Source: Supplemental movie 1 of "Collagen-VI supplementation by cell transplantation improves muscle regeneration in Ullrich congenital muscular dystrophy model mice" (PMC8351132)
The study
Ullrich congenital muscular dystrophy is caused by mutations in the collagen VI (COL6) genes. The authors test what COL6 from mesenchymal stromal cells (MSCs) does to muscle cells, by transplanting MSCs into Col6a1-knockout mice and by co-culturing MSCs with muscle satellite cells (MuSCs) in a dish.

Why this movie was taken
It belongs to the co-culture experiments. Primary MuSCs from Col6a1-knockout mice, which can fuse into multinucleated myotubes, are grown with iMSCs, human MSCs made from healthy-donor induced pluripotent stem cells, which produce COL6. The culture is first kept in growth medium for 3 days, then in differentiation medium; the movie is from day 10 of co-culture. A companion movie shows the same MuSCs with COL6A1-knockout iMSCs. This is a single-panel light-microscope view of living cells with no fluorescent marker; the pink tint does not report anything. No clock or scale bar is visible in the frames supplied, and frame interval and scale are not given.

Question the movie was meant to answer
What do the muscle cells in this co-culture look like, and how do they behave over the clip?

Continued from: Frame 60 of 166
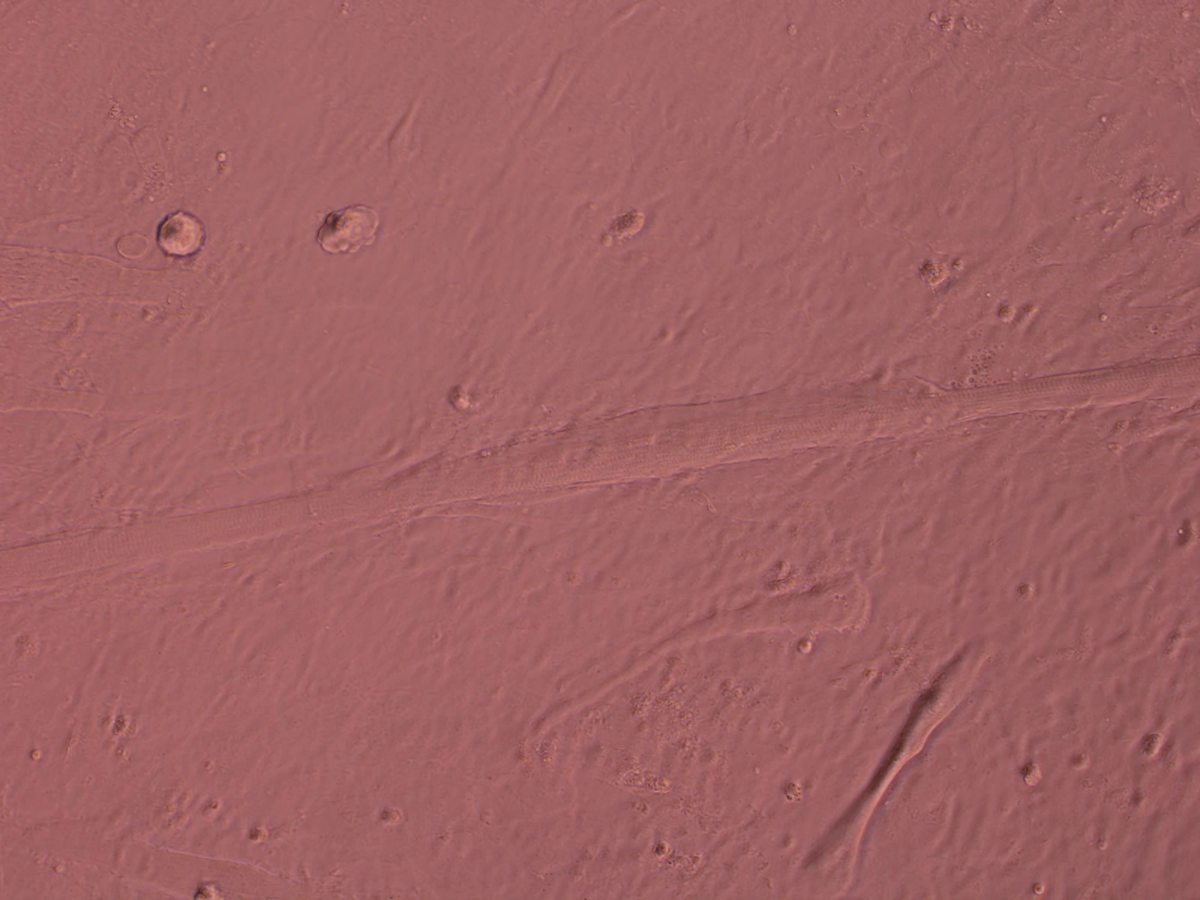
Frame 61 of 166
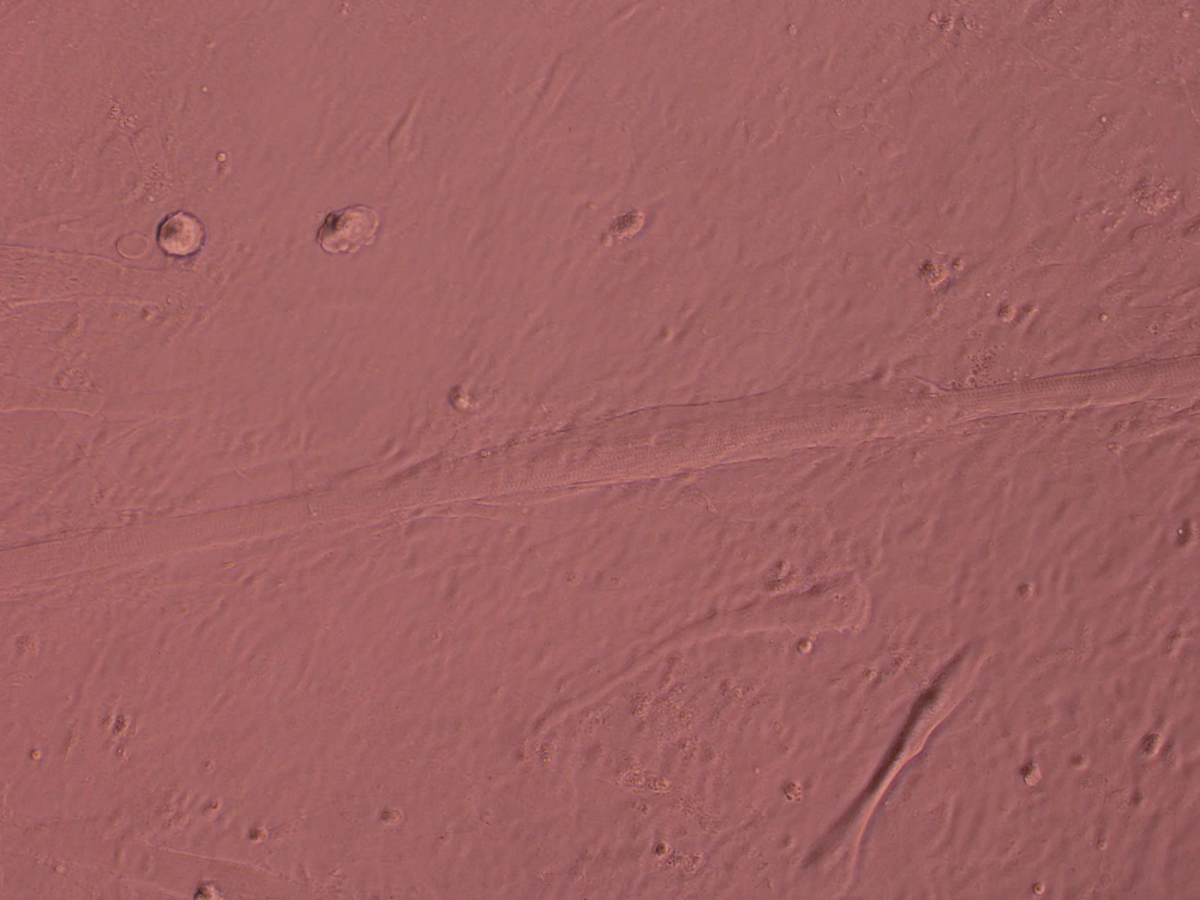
The myotube holds its contraction across this single-frame step and is only just starting to let go. The thick stretch is still about 2% shorter than at rest, and its two sides remain drawn together. A contraction that spans more than one frame and then eases fits an active state outlasting the trigger, because calcium takes time to be pumped back into the sarcoplasmic reticulum.

The junction-like mark across the thinner stretch has been drawn very slightly toward the thick stretch, and the fibre just beyond it hardly at all. The pull thus dies away near the mark, either because the fibre is well anchored there or because the part beyond is a separate or less active segment. The cross-bands remain visible and in register. The rounded cell beside the fibre and the end of the possible second myotube are not clearly displaced.

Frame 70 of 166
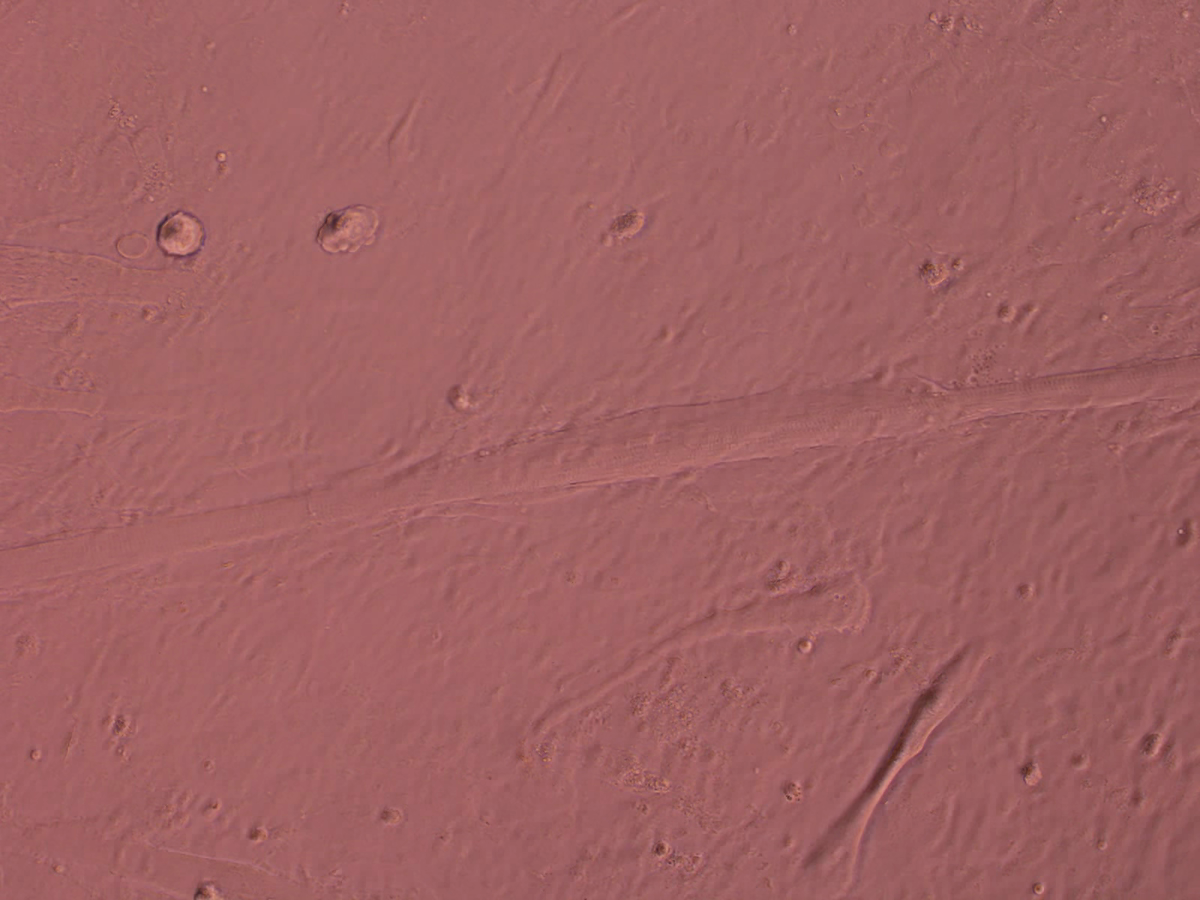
The myotube relaxes by frame 63, contracts again at frames 64–65, and relaxes once more. The second contraction comes before the flanks have settled, and it is slightly weaker in the middle. By frames 67–69 the thick stretch is longer than at rest, and its width falls below the resting width as its length rises. The flanks are shortened at that moment. The order repeats that of the earlier contractions: the middle shortens first, then the flanks shorten and pull it out, so relaxation is not simultaneous along the fibre.

The segment beyond the junction-like mark behaves differently. It does not follow each twitch but creeps slowly toward the mark while the contractions continue, as if summing them. That could mean slower contraction in a separately activated segment, or slow yielding of its attachments.

The cross-bands soften with loss of image detail. The possible second myotube, the spindle-shaped cell and the broad-ended flat cell do not twitch.

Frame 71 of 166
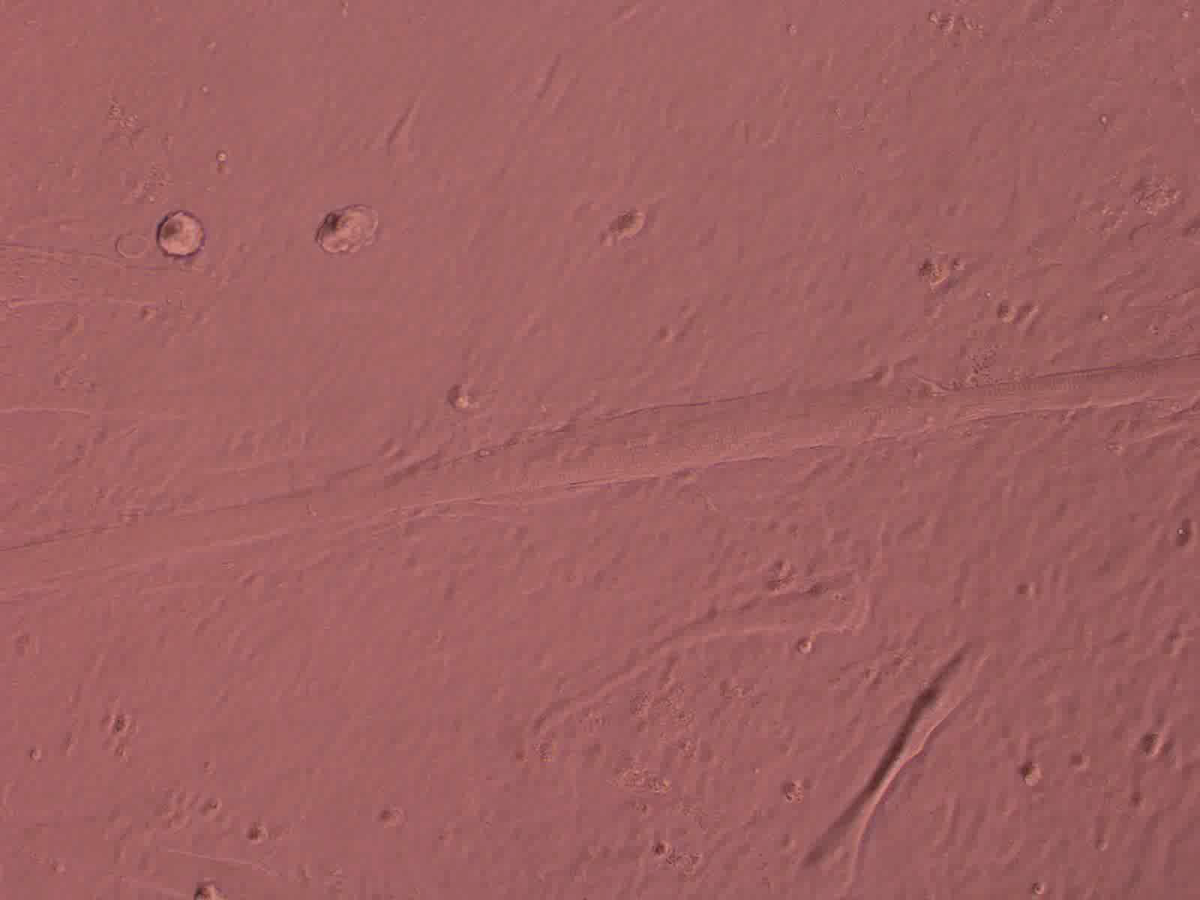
The myotube does not contract across this single-frame step. Its middle is still slightly longer than at rest after the last contraction and is easing back, so what shows here is the end of relaxation.

The cross-bands and fine processes fade in the same step as texture in the surrounding layer and in the possible second myotube, so this is compression, not sarcomeres or matrix coming apart. The lattice was shortening a few frames earlier and is probably unchanged. With this detail lost, a very small local change in sarcomere spacing could be missed. The spindle-shaped cell also keeps its shape.

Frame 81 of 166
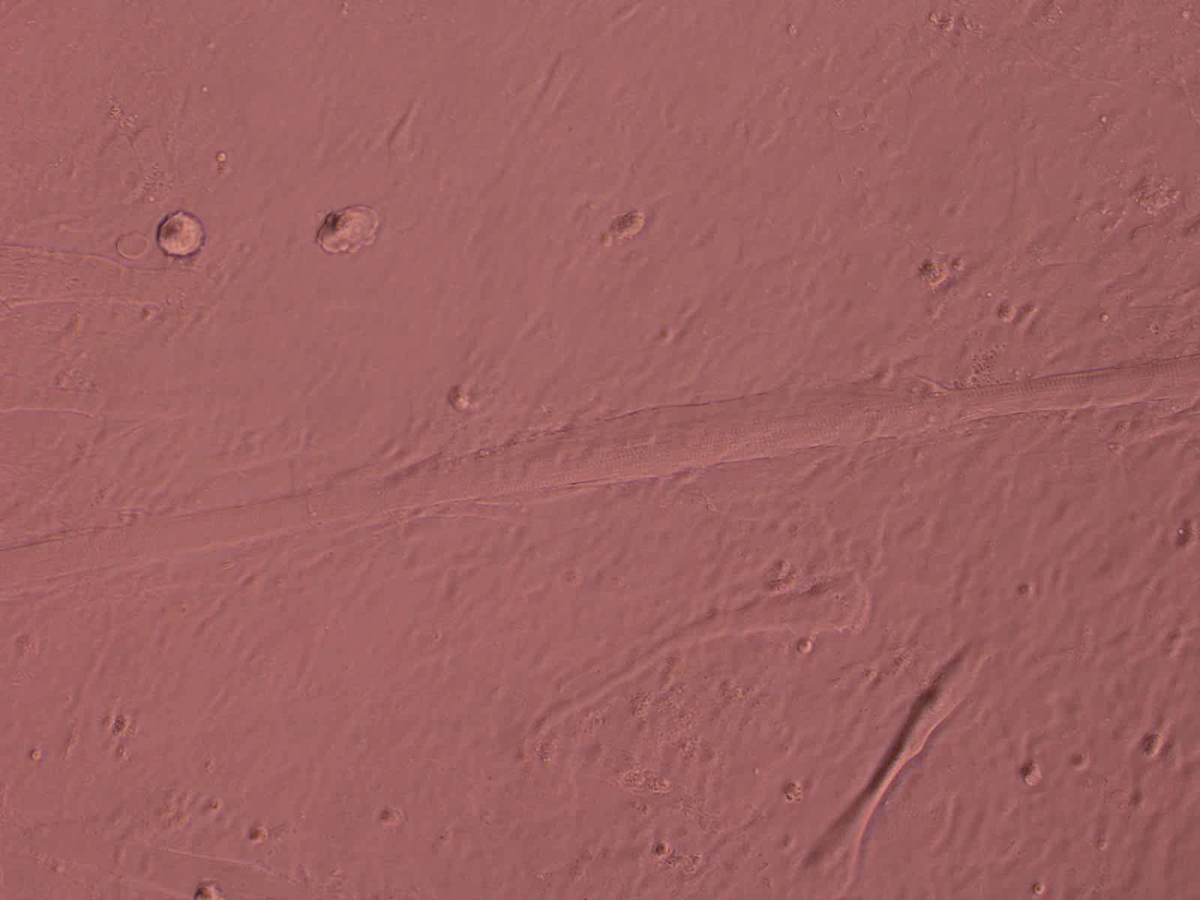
The myotube finishes relaxing and then contracts once, at frames 77–79. The thick stretch shortens by a little under 2%, the granular patch on the upper border is carried toward it, and by frames 80–81 the middle has again lengthened past rest as the flanks pull back. In muscle generally, calcium binding to troponin moves tropomyosin off actin and lets myosin pull; here that switch is probably closing, opening and closing again within a few frames.

Cross-bands are again regular and in register along the thick stretch at the end, returning together with texture in the surrounding layer, so repeated contraction has not visibly disordered the sarcomeres. The lined process near the two rounded cells does not twitch; its lines run lengthwise and cross-bands cannot be confirmed, so its identity as a second myotube remains tentative. The blebbed cell has begun to change: a small bulge is growing slowly at one end of it, which fits a stressed or dying cell. The spindle-shaped and broad-ended cells have not moved.

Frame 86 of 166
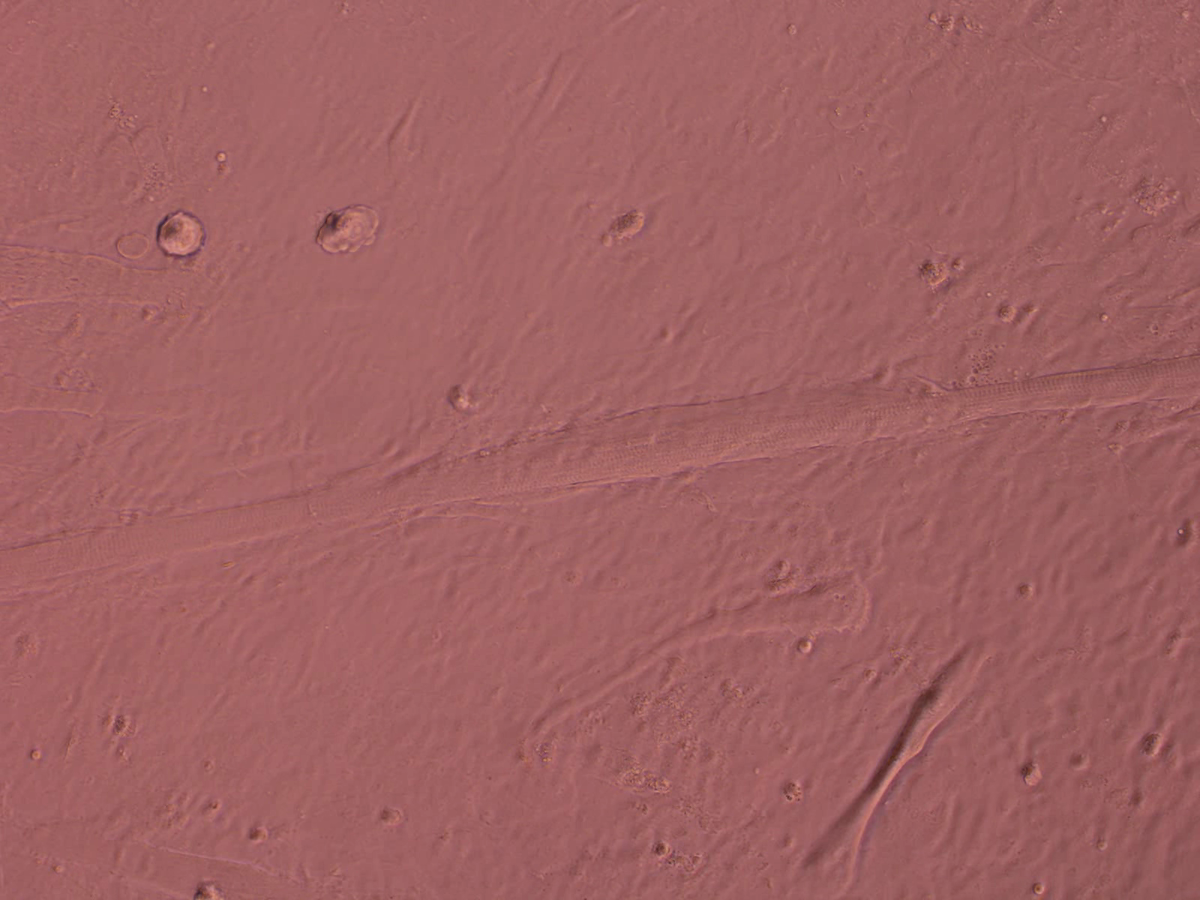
The myotube eases from its stretched state back to resting length over this interval, with no new contraction. The return takes several frames, longer than the contraction itself, which suggests viscous drag from the layer and slow fading of tension in the flanks.

Sharper detail now shows faint, regular cross-bands on the thinner stretch beyond the junction-like mark, away from the thick part. They appear with better image detail, so they are not new assembly. The contractile lattice therefore seems to exist on both sides of the mark, yet the twitch movement fades out near it. The mark could be a fold, an overlying cell edge, a firm attachment point or a boundary where two muscle cells meet end to end; without a membrane or nuclear stain these cannot be separated, and it bears on whether this is truly one continuous syncytium.

The spindle-shaped and broad-ended cells are unchanged.

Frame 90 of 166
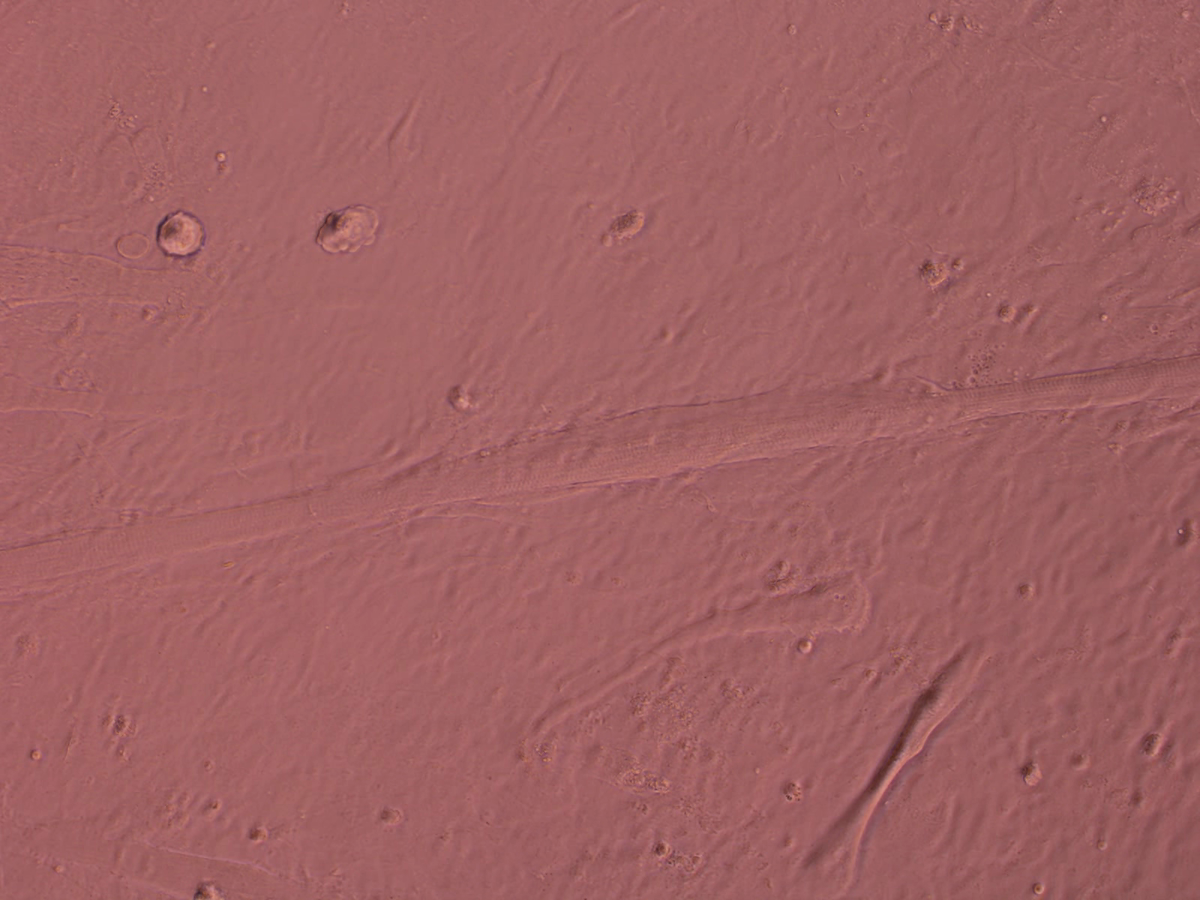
The myotube contracts strongly at frames 88–89 and is already relaxing at frame 90. The thick stretch shortens by about 2% and widens slightly, as much as in the strongest earlier contractions, so the fibre has recovered fully after the previous one and shows no sign of fatigue.

The contraction also tests the junction-like mark. The thinner part on the thick stretch's side moves toward the middle, the mark follows only slightly, and the banded segment beyond it hardly moves with the twitch. A continuous, evenly activated fibre would be expected to carry the movement further, so the mark may be a boundary between two muscle cells, or a point where the fibre is held firmly to the layer. Cross-bands persist on both sides, so the difference is not an absence of sarcomeres.

The possible second myotube, the spindle-shaped and the broad-ended cells do not move in step.

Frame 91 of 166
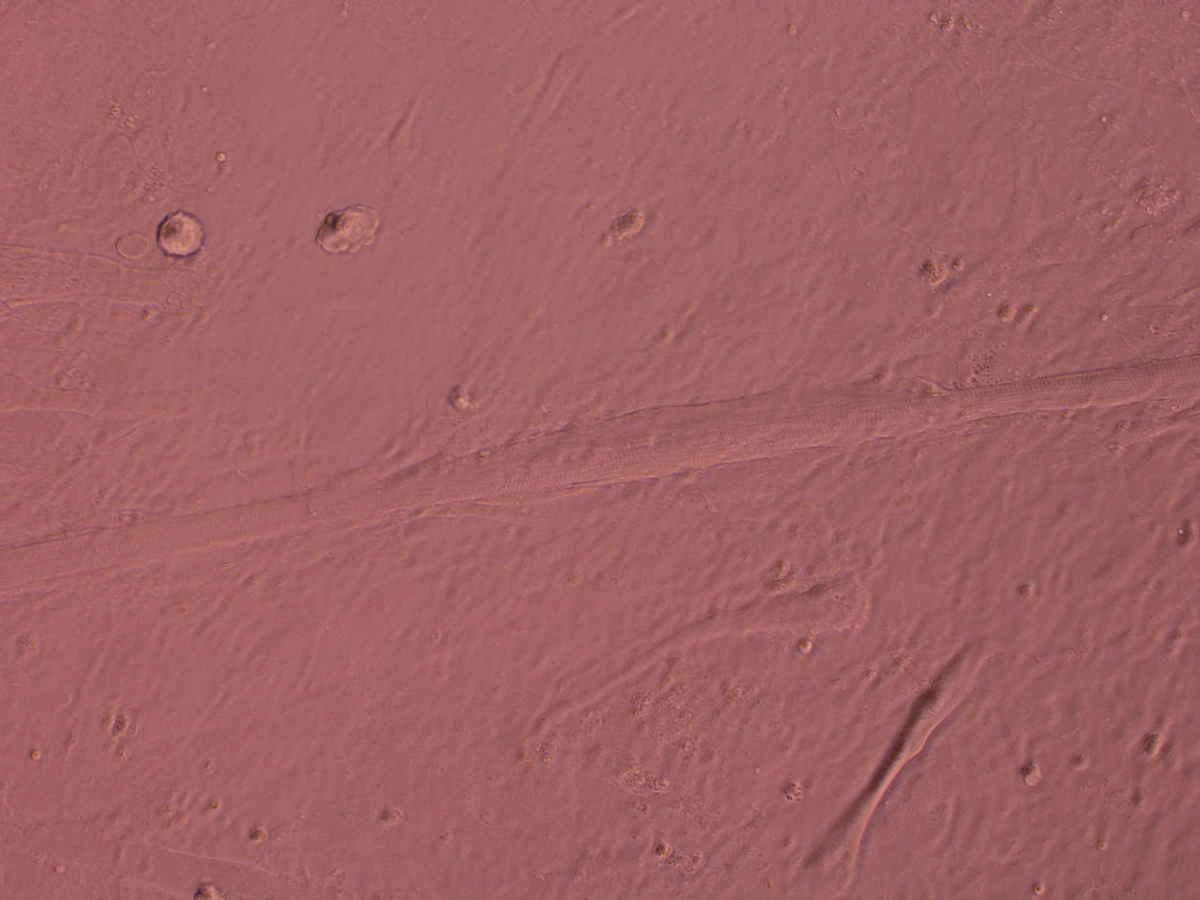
The myotube goes on relaxing across this single-frame step. The thick stretch gives back more of its shortening, while the flanks already begin to move outward. The middle and the flanks are therefore out of phase: the flanks are taking over the pull while the middle is still letting go.

The cross-bands on the thinner stretch soften slightly together with texture in the surrounding layer, so this is a loss of image detail, not a change in the sarcomeres. The junction-like mark is almost back at its resting place. The end of the possible second myotube and the spindle-shaped cell are still.

